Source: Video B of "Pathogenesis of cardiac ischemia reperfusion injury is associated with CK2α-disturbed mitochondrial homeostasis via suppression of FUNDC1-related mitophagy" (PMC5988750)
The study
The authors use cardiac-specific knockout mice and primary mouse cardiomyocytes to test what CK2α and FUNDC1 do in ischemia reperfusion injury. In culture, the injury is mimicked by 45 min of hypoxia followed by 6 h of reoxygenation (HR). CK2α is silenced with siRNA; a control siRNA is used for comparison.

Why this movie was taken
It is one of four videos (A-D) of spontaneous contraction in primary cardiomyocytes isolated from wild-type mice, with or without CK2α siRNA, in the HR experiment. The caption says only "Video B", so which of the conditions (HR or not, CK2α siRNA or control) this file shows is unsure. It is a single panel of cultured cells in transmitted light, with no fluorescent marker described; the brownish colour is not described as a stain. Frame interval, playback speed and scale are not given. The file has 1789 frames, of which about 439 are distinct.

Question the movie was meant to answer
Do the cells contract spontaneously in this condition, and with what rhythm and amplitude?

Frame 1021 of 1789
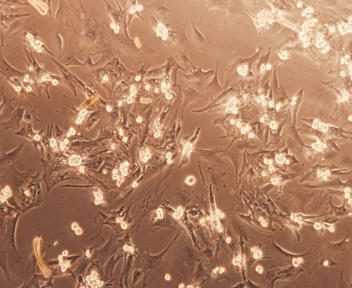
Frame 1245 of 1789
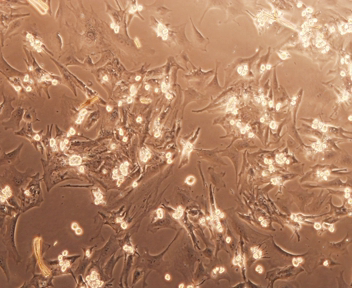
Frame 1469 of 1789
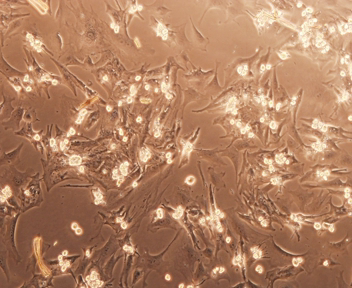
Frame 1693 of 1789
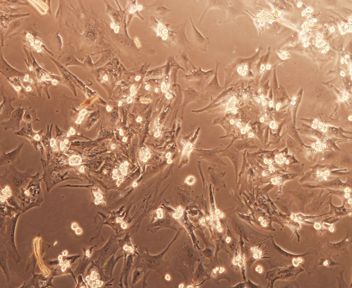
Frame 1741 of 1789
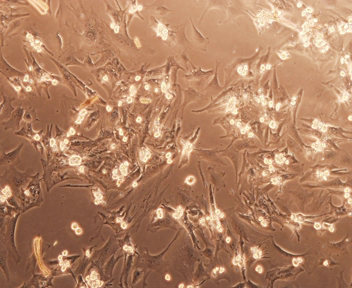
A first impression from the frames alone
Possible echo beat: a late central contraction followed by an ordered return beat. Seen in frames: the islands across the gap shorten at about 1336 and the central island only at about 1366. The intermediate island shortens again at about 1372 and the islands across the gap at about 1378, their shortest interval (about 42). The return order, central then intermediate then across the gap, is what an echo predicts. The central island does not respond again to 1378, as expected if refractory. Inference: slow outward conduction let the start of the path recover and be re-excited. A delay of about 30 also occurs at 628-658 with no echo, so delay alone is not enough; a second, unidirectionally blocked path or an early ectopic focus is needed.

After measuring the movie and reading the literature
Delayed heartbeats may bounce back between cell islands
Twice in one movie of cultured mouse heart cells, a beat reached the last cell island unusually late and the first island then beat again early, as if the beat had bounced back. The order is seen, but the cause was not tested.

The decisive tests, pacing, cutting a bridge and voltage recording, cannot be run on a movie. What follows is an order of contractions; the cause is inferred.

The cells in Video B form beating islands joined by thin bridges. The right-hand islands usually lead, an intermediate island follows and the large central island comes last. The reported event is real. The right islands contract at 1336 and relax fully by 1360. The centre contracts at 1366, the intermediate island and lower bridge at 1372, the right islands again at 1378. That interval, 42 frames, is the shortest of 20. The return is active contraction: it matches ordinary right-hand beats, whereas at 5 of 5 non-echo central beats those islands are relaxing. Image updates limit each onset to about 6 frames, so each return step is only one update. The intermediate island had only half relaxed; the lower bridge had relaxed fully.

A second event, at 58-115, makes 2 of 16 central beats. These two have the longest intermediate-to-centre delays, a rule chosen after seeing the data, and an upper bridge restarts with the centre only in them. All 16 central beats follow a right-hand beat within 48 frames. Delay lengthens after short intervals, but weakly once doubtful beats are removed (-0.56, n = 13, P = 0.045). Two early right-hand beats never reached the centre, which then paused for 165-171 frames without beating alone.

Several measurements go against an echo. Three other beats with right-to-centre delays of 27-30 gave no full return. The staged route through lower cells is partly reversed in 3 of 16 beats, and one of its markers may be passive. The centre and upper bridge start in the same image, so a local focus is possible. The first reader's refuter was not met: neither right nor intermediate island moved before 1366.

Video C has one similar event, found also by an automatic search. But its centre once beat before the leader and twice apparently without it, so it is not a clean confirmation. Videos A and D show no field-wide early beat, but mostly lack long delays.

An echo is the best reading, at about 55%. An independent central beat conducting backward is next, at about 32%.

The paper says only that rhythm and amplitude were sustained, and Figs. 1-3 and the supplemental legends plot no conduction. The nearest opened paper reports sustained re-entry in monolayers, so this is a new case of a known kind. The condition of Video B is unknown; nothing follows about CK2α or hypoxia.

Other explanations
1. Independent central (or nearby) beat conducting backward, about 32%.
For: shared start of C and upper bridge; central interval before 1366 is an ordinary 90; in Video C the centre beat at 1102 preceded the leader (1108), and centre beats at 1225 and 1435 had no leader beat within 117 and 129 frames (the last two lie in long-held frames), so such islands can beat on their own.
Against, in B: central pauses of 171 and 165 frames when R failed to conduct, without an escape beat (2 of 2); 16 of 16 locked to R; staged spread before it in both events.

2. Early ectopic beat in R with coincidental order, about 8%.
For: R intervals vary 57-123.
Against: I and lower bridge moved before R in the reported event, C/I/upper bridge before R in the second (2 of 2).

3. Stretch-triggered excitation, about 4%: not testable here. Passive pulling alone is rejected.

4. Codec, freeze or drift, about 1%: shift at most 0.6 px; held blocks cannot make a full relaxation and re-contraction. Codec does limit the fine order.

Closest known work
Nearest opened: PMC4452796 (passages). Same: spontaneous re-entry with a slow segment in cultured (neonatal rat) cardiomyocytes. Differs: sustained rotation, 255 ms, calcium mapping in a monolayer. Left as new: isolated single return beats between sparse islands, seen at the two longest I-to-C delays, if the echo reading is right.

Others opened in passages:
- PMC3123623: fibroblasts between cardiomyocytes add delay (11 ms with two) and can lose synchrony; no return beat in the passages read.
- PMC4637158: simulated re-entry through poorly connected tissue gives ectopic beats.
- PMC5641936: simulated spiral re-entry in homogeneous neonatal mouse tissue.

Not opened (abstract only): PMC13243775, isolated AV nodal echo beats in a patient.

Echo and reflection as such are established knowledge. My searches returned few on-target papers, so older culture work may be missed.

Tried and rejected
- Undetrended block analysis: swamped by drift; replaced by running-median subtraction.
- Codec/duplicate frames as cause: limits timing only.
- Passive pull: rejected.
- R-to-C delay as sole predictor: rejected, 30 occurs once with and once without a full echo.
- Partial echo at 658: too small to count.
- First cross-movie scan: failed to find the known C event, so replaced by a check.
- Video C as clean confirmation: withdrawn, its centre can beat first or alone.
- Fixed staged route as a rule for all beats: not supported, 3 of 16 beats reverse part of it.

